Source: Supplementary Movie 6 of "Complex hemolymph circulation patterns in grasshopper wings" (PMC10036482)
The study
The authors inject neutrally buoyant fluorescent polystyrene particles (3 and 6 µm) into the abdomen of live adult American bird grasshoppers (Schistocerca americana), restrain them at rest with the wings spread between glass slides, and film the particles by fluorescence microscopy to track hemolymph movement in wings and body.

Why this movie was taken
It covers the trailing edge region, one of five wing regions compared. Three grayscale panels: left, forewing trailing edge; middle, hindwing trailing edge with the fan-like anal veins, near the hinge and abdomen, with the posterior scutellar branch drawn in teal; right, hindwing trailing edge at the wing margin. Bright moving dots are particles; some particles can stick to tissue. Wing drawings shade the region green and box the filmed area in cyan. Wing base is left, right and left, respectively. The green arrows are not explained. Printed: recorded at 49, 40 and 49 fps, 497 frames each, playback 30 fps; scale bars 400, 800 (small print) and 400 µm. There is no running clock.

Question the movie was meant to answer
Do particles move in the trailing edge veins of each wing, where, and in what manner?

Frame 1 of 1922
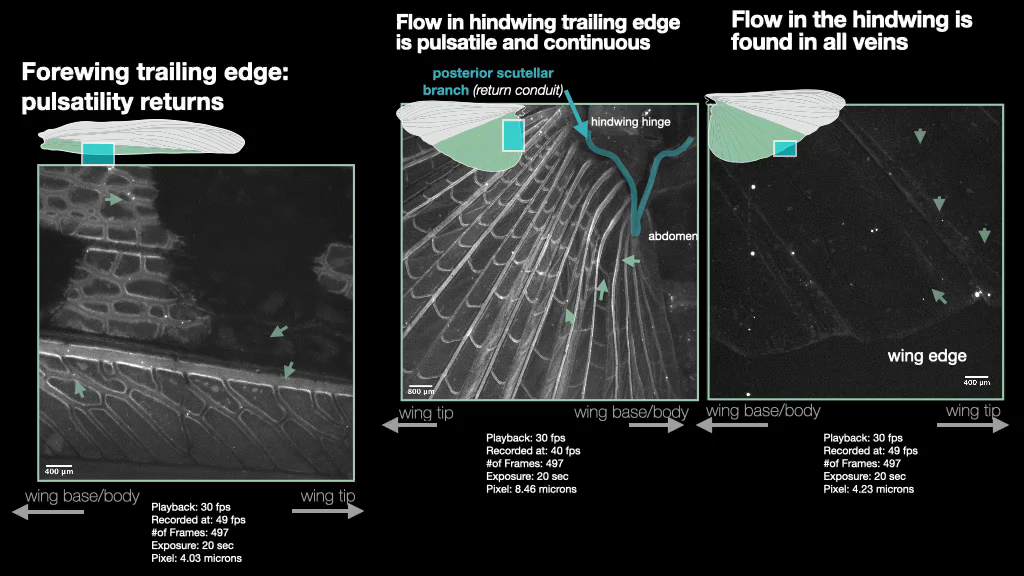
The grasshopper's wing is living tissue perfused by an open circulation. Hemolymph runs inside tubular veins, which in insects generally also house tracheae and nerves, between two thin sheets of cuticle. In many insects, blood enters along the leading edge and drains back through the trailing edge to the thorax, where a pulsatile wing heart beneath the scutellum draws it out by suction [PMC10113369 for the suction] and passes it toward the dorsal vessel. The trailing edge is therefore expected to be the return side, and the particles, carried with the hemolymph, will test whether it moves here, in which veins, and whether in pulses or steadily.

The plumbing differs between the wings. The forewing has a mesh of small cells on the leading side of a stout longitudinal vein, with oblique branches running from that vein to the wing edge; the mesh is interrupted by dark areas, probably pigmented cuticle. The hindwing's long anal veins converge on the hinge, joined by curved cross veins, so blood has many parallel routes toward the drawn scutellar branch. The vein walls are visible probably through cuticle autofluorescence.

Particles have already reached the wings from the abdomen: bright dots lie in the forewing mesh and at the hindwing margin, including a cluster near the edge, so hemolymph has probably exchanged this far out. A single frame cannot separate drifting particles from stuck ones, nor give flow direction.

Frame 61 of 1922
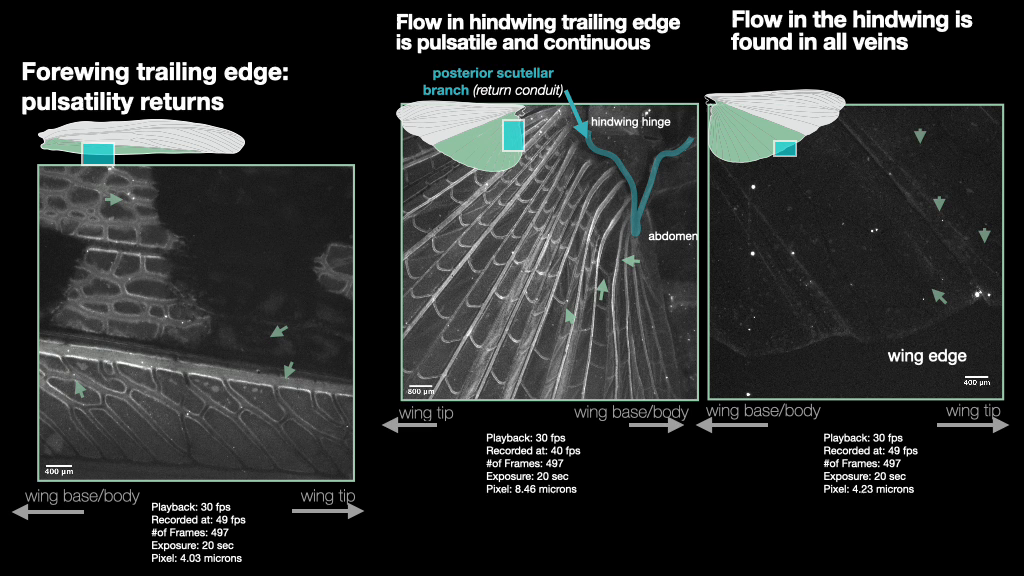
Hemolymph cannot be judged moving or still over this stretch, because all three views remain held on their opening images. The unchanged dots in the forewing mesh, the anal fan and the hindwing margin are therefore not yet shown to be stuck, and the fan's lack of moving particles says nothing about its flow.

The still images do help to sort the dots by place. Several small ones lie on vein lines, where hemolymph could have carried them. One large round dot lies beyond the wing edge, outside the living tissue altogether, so the similar large dots on the hindwing margin may sit on the wing surface or the glass. Only motion along a vein will show which particles report blood flow.

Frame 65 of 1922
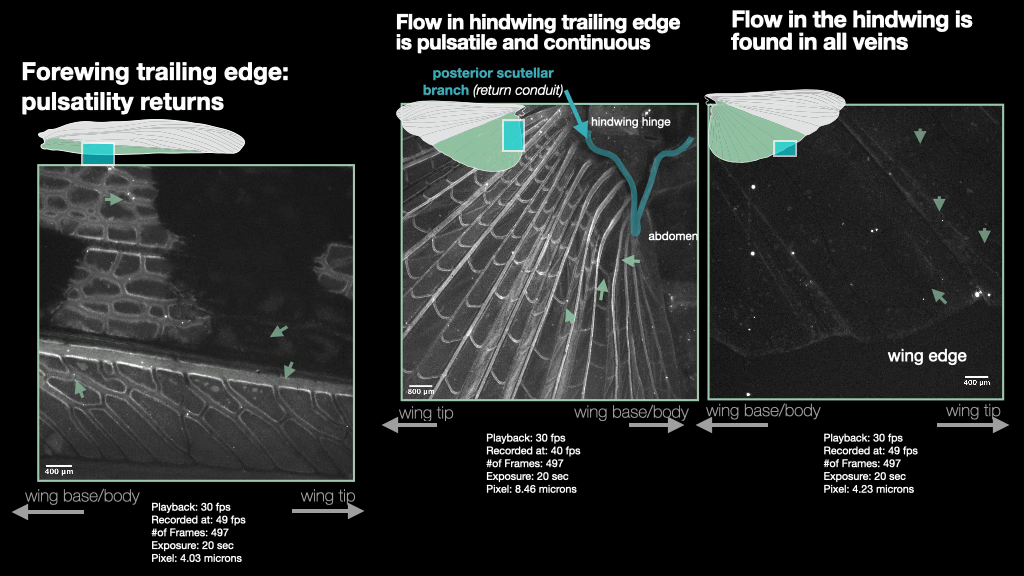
The forewing recording begins here, and its hemolymph shows no advance greater than about 15 µm. This interval lasts less than a tenth of a second of recorded time, so slow drift or the quiet phase between pulses would look the same. The particles in the mesh, the one at a vein junction among the oblique branches and those in the stout longitudinal vein cannot yet be called stuck. Both hindwing views are still held images and cannot be used to judge flow.

The mesh's ragged borders, and the similar fragment farther toward the wing tip, suggest one vein network crossing dark, pigmented wing areas that mask the fluorescence. Blood could be passing through the dark area with its particles dimmed or hidden.

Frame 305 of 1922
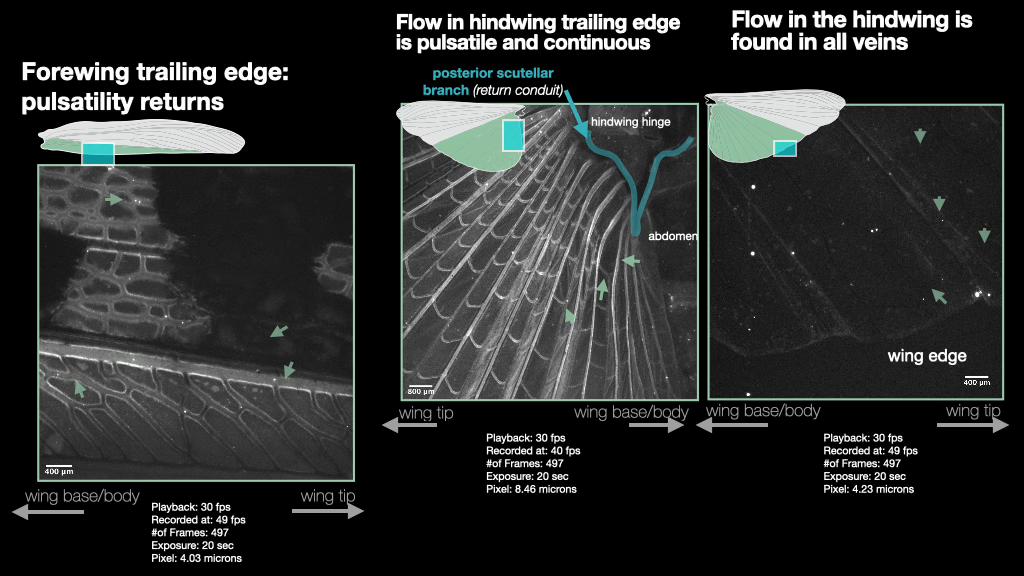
Hemolymph in the forewing trailing edge drains toward the body in distinct pulses. A single bright particle enters the stout longitudinal vein from the tip side and travels about 1.2 mm baseward, ending just past the arrow on that vein. It surges at about 1.5 mm/s, slows below 0.1 mm/s, then surges again. A particle nearer the base surges on the same schedule and leaves toward the body. Surges come every 1.3-1.5 s, about 0.7 per second, a little slower than the roughly 0.9 Hz compressions recorded around the abdominal heart of this species [PMC2672055].

Rhythmic suction from the thoracic wing heart is the likely cause, although breathing movements could also drive pressure pulses. After one surge the particle nearest the base slips back about 90 µm before going forward again, so nothing here fully blocks backflow.

Flow is not uniform. A particle in an oblique branch creeps baseward, while a faint one in the dark area wanders about 0.3 mm with a net shift toward the tip and the mesh pair shifts slightly tipward. Cross-connections evidently allow local routes against the main drainage. Both hindwing views are still held images.

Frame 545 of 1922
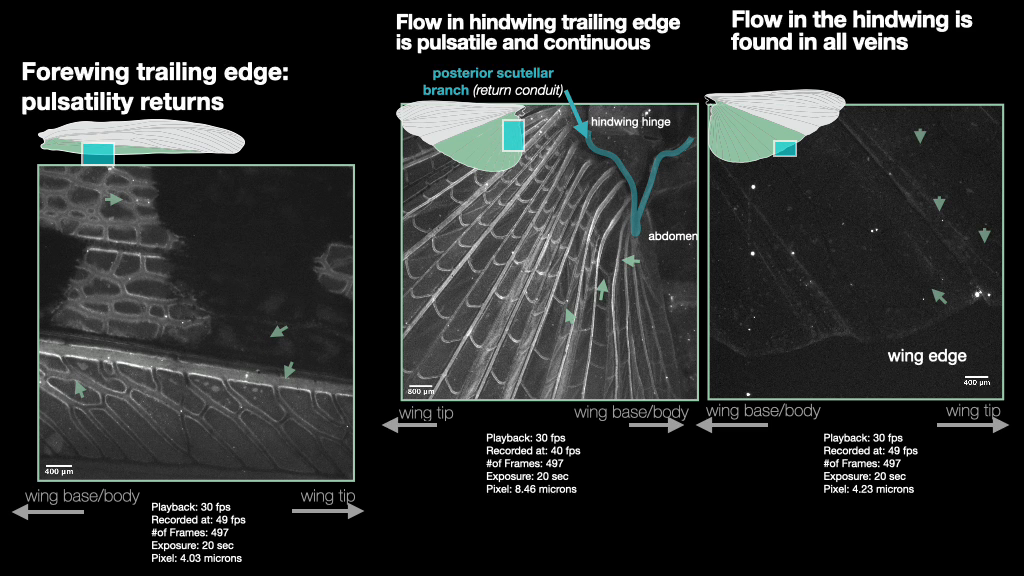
Hemolymph in the forewing's stout longitudinal vein keeps draining toward the body in pulses. The first particle does not stop at the arrow: it advances another 1.7 mm or so in surges about 1.5 s apart, pausing at a different place each time. A second, brighter particle enters from the tip side and covers about 1.6 mm in two surges, peaking near 1.8 mm/s. A third, closer to the base, barely moves for seconds, then jumps about 0.3 mm in step with the first.

Pauses that follow the clock rather than particular spots, and surges shared by particles millimetres apart, fit a pressure pulse acting on the whole vein better than brief contact with the wall. Suction by the wing heart would do this, although no pump is in view. The third particle's long rests suggest that it sits near the wall, where flow is slow, or catches on it.

Smaller vessels move less. A particle in an oblique branch steps baseward by about 0.3 mm, the junction particle creeps by less than 0.1 mm, and the faint one in the dark area continues toward the tip. In the mesh pair, one particle pulls ahead tipward by over 0.1 mm while its neighbour lags. Both hindwing views remain held images.

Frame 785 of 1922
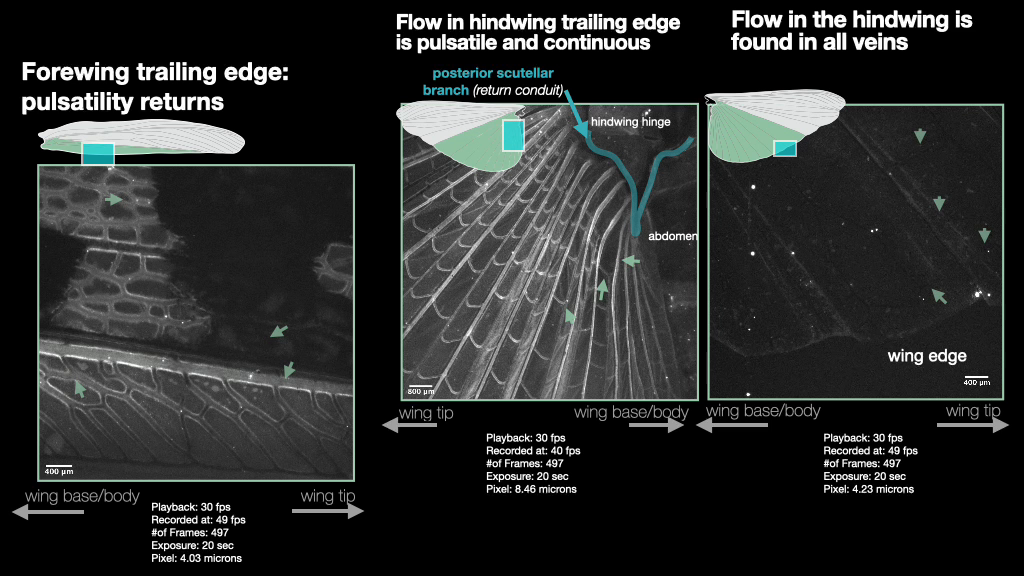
Hemolymph moves through the small veins of the hindwing margin, whose recording starts partway through this interval, and it moves steadily rather than in steps. The small particle by the middle downward arrow is one particle drifting about 0.2 mm baseward, slowing as it nears a longitudinal vein; it repeatedly dims and brightens, perhaps by tumbling or moving through focus. Another passes the arrow nearest the wing edge at roughly 0.3 mm/s, heading toward the base, then turns along a vein toward the edge. Two more enter from the tip side, beside the other two downward arrows, and start toward the base.

Several fine veins thus carry blood at once, mostly from the tip side toward the base. The brightest dots and the edge cluster stay fixed and do not report this flow.

In the forewing, the second traveller ends its last surge and slips back about 30 µm. The recording then stops and is held, so the bright spot remaining in the vein is this particle's final image, not a stuck particle. The anal fan is still a held image.

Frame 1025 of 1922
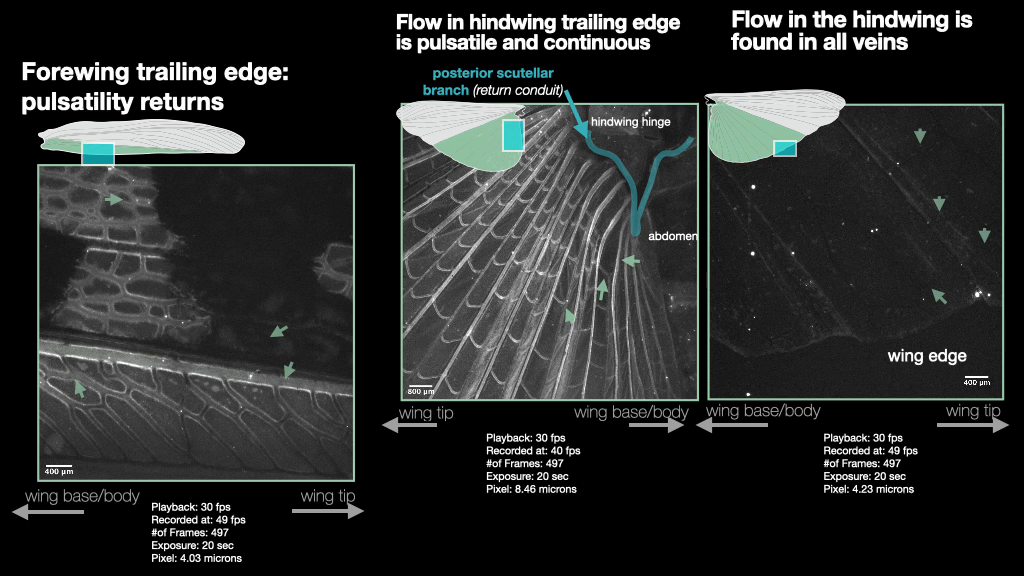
Hemolymph flows continuously from the tip side toward the base through cross veins of the outer hindwing. The faint dot near the arrow farthest from the wing edge and the one later seen near the neighbouring longitudinal vein are the same particle, which crosses about 0.7 mm at a nearly constant 0.16 mm/s. The particle by the arrow nearest the wing tip does not vanish either: it follows a lower cross vein for about 0.5 mm at 0.15 mm/s until it reaches the same longitudinal vein.

Neither shows the stop-and-go surges seen in the forewing's stout vein. The narrow, branching path probably damps the pump's pressure swings, although the two wings were recorded separately. The particle by the middle arrow nearly stops at the longitudinal vein, and the one that turned toward the edge continues that way until lost, so speed and direction differ among neighbouring veins.

The large dots and edge cluster remain fixed. The forewing and anal fan are held images, so their stillness carries no information about flow.

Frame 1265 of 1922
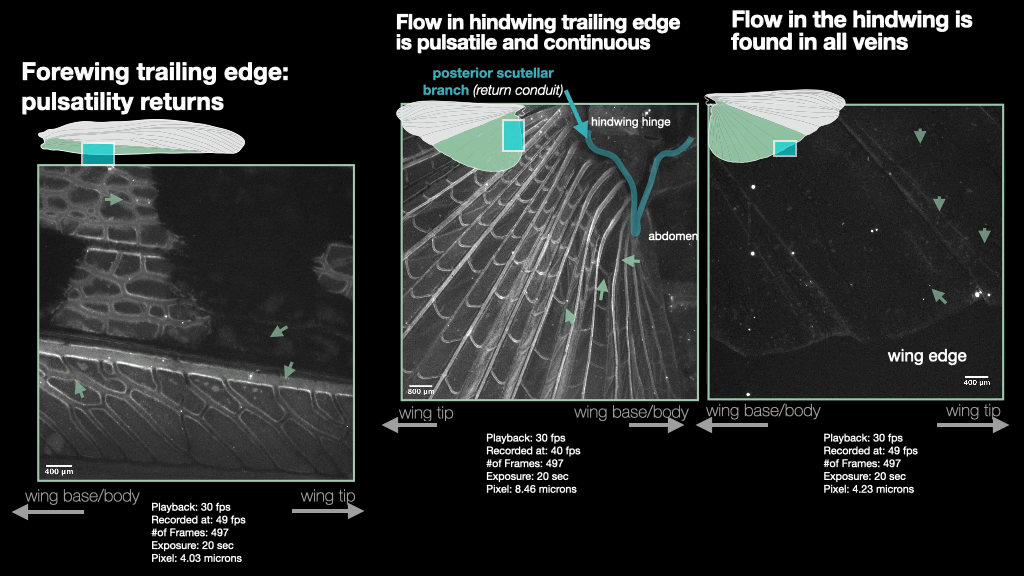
Hemolymph slows where the hindwing's cross veins meet the longitudinal vein, then passes on toward the base. The upper particle reaches the longitudinal vein and crosses it at about 0.08 mm/s, half its earlier speed. The lower one rests at its crossing for more than a second, then continues along the cross vein on the far side at about 0.33 mm/s, roughly double its earlier speed. A wider lumen, a junction where streams meet or brief contact with the wall could cause the delay; the movie does not separate these. Resumed travel shows that the rest was not permanent adhesion.

The large dots and the edge cluster hold their places, so most bright dots here still report nothing about current flow.

Near the end the margin recording returns to its start, and the same particles reappear at their first positions; these are not new arrivals. The forewing and anal fan are held images, so no lull, lodging or absence of flow can be read from them.

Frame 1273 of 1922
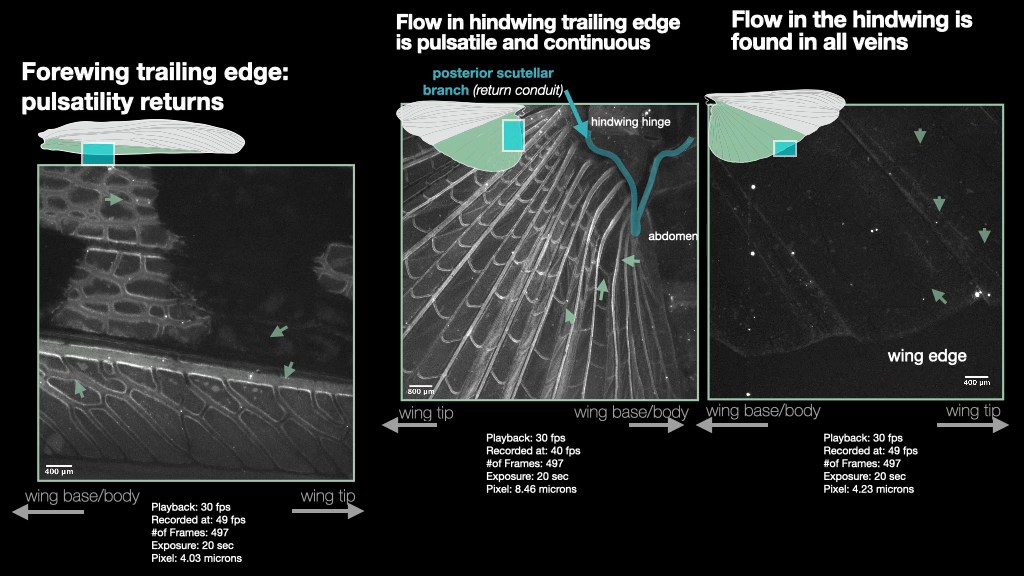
Hemolymph shows no new event in this interval of about 0.14 s, because the margin view is repeating its recording and the other two views are held. The small particle near the middle downward arrow has not just arrived. It is the same slowly drifting particle, dim at the start and bright at the end while moving only a few tens of micrometres at most. Tumbling or passage through focus could make it blink, as could the way the frames were stored.

Its reappearance in the repeat is therefore not independent evidence that this vein carries many particles. It still marks a vein with slow drift of about 0.1 mm/s, well below the pulses in the forewing's stout vein. The large margin dots and edge cluster are unchanged.

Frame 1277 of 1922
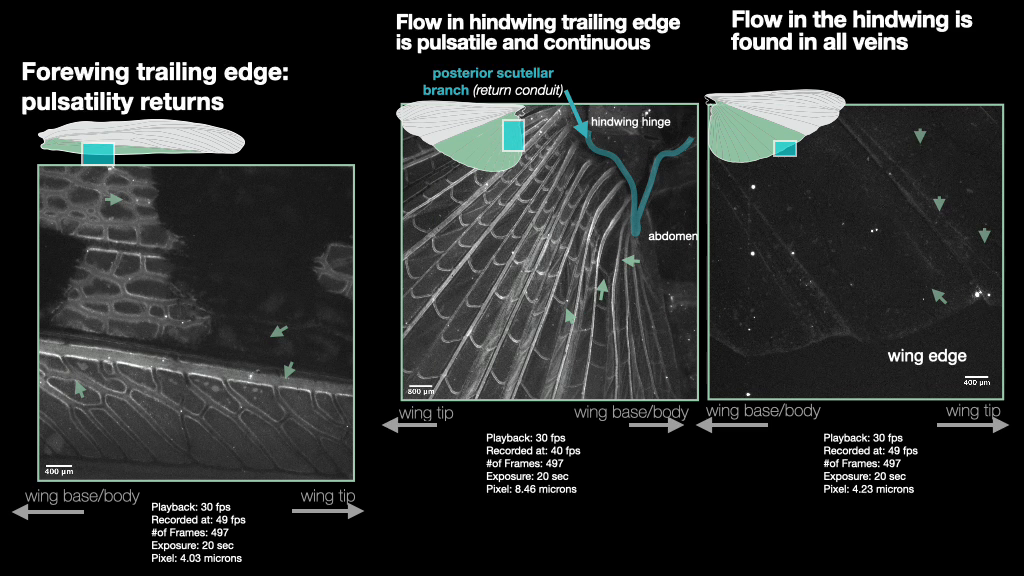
The anal fan's recording starts here, and its hemolymph makes no resolvable advance in this interval of about a tenth of a second. Sharp dots beside cross veins near the lowest arrow, along veins closer to the hinge and near the abdomen keep their places. So short a stillness does not show that they are stuck: slow flow or the quiet phase between pulses would look the same. Those lying on veins suggest that tracer has entered the fan.

The margin view is still repeating its earlier recording, and the forewing is a held image, so neither adds evidence about flow here.

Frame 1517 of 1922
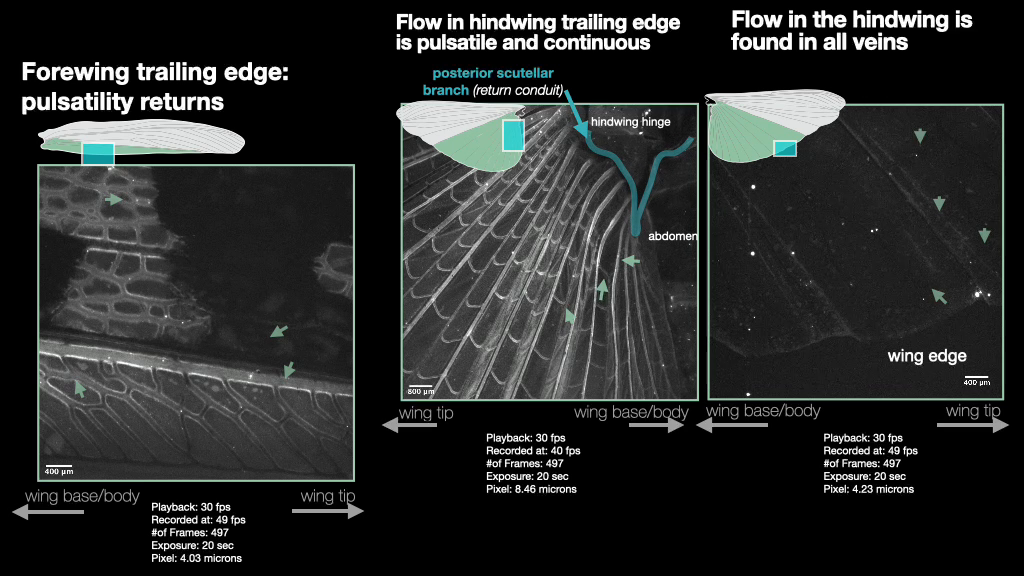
Hemolymph in the anal fan moves toward the hinge in pulses and changes veins on the way. A particle near the upper two arrows passes through a cross vein to the next anal vein, then turns toward the hinge, covering about 1.6 mm in 6 s. It surges to about 1 mm/s and nearly rests in between. Surges come every 1.9-2.0 s, about 0.5 per second, and a second particle, by the lowest arrow, advances on much the same beat by about 0.9 mm toward the hinge. That places these veins on a return path toward the scutellar branch, with rhythmic suction from the wing heart as the probable driver.

The fan does not drain as one sheet. A particle farther out on the wing-tip side drifts about 0.45 mm away from the hinge along its vein. Another takes a cross vein to its neighbour and then also steps away. Cross veins seem to link opposing streams, so blood may loop between anal veins before leaving. A particle in the veins nearest the abdomen moves hingeward.

The forewing is a held image, and the margin repeats its earlier recording.

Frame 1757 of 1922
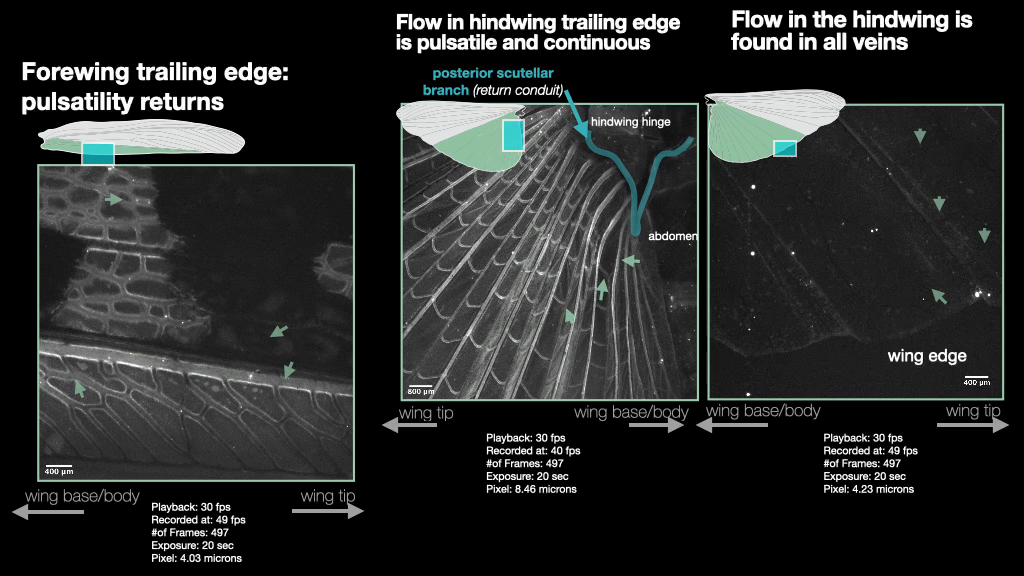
Hemolymph in the anal fan carries a particle up to the side of the drawn scutellar branch. The one that changed veins runs about 1.5 mm farther along its new vein toward the hinge, in surges about 1.7-2 s apart that reach 1.6 mm/s, and then stays beside the branch for nearly 2 s. It is not seen to enter the branch. It may have met a turn, a slow junction or the wall. The approach supports the branch as the fan's outlet, without showing the last step.

The second particle surges once more, in step with the first, and crosses toward a neighbouring vein, its last drift being slightly away from the hinge. The particle that had been moving outward now turns into a cross vein toward the next anal vein, and the other outward-moving one keeps stepping away from the hinge. Drainage and exchange between veins thus go on together, under one shared beat.

The forewing is a held image, so its still bright spot does not indicate sparse tracer or slow flow. The margin view repeats steady transport already seen.

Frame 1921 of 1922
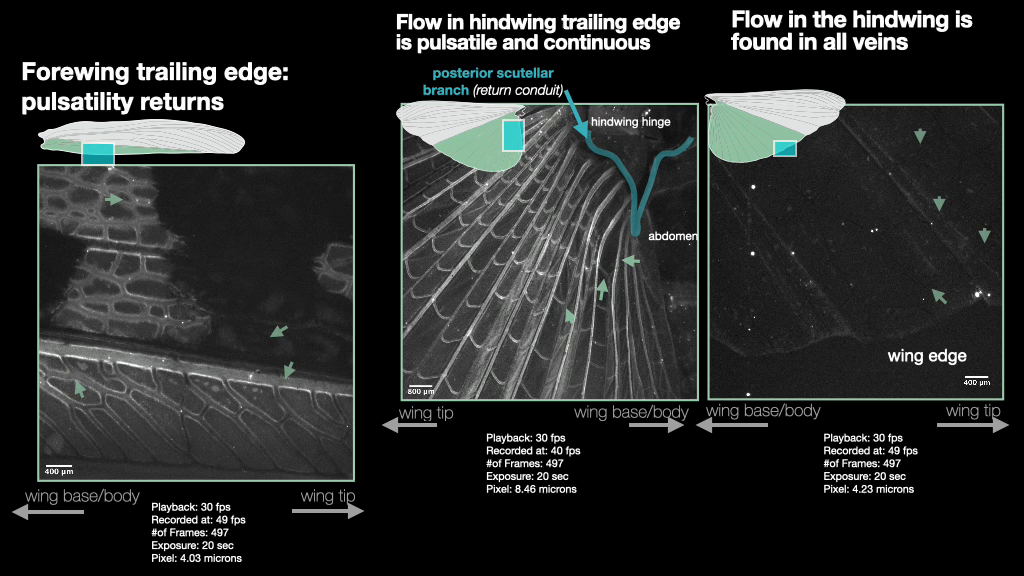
Hemolymph adds no new behaviour as the movie ends. In the anal fan the particle beside the scutellar branch stays there for the last fraction of a second of recording, and the view is then held. At the hindwing margin, the small dot on the tip side of the arrow nearest the edge cluster is the particle seen earlier resuming its journey past the longitudinal vein, moving toward the base at about 0.3 mm/s; the recording then returns to its start a second time. The forewing remains a held image.

Taken together, the particles show pulsed drainage toward the body in the forewing's stout vein, pulsed movement toward the hinge in some anal veins, and steady flow in fine veins at the hindwing margin. Suction by the thoracic wing hearts would explain pulses that are strong near the body and absent at the margin, but no pump is filmed here. Some particles also moved away from the body, so the return side contains loops. Four particles followed at the margin cannot show flow in every hindwing vein, which remains the authors' conclusion.

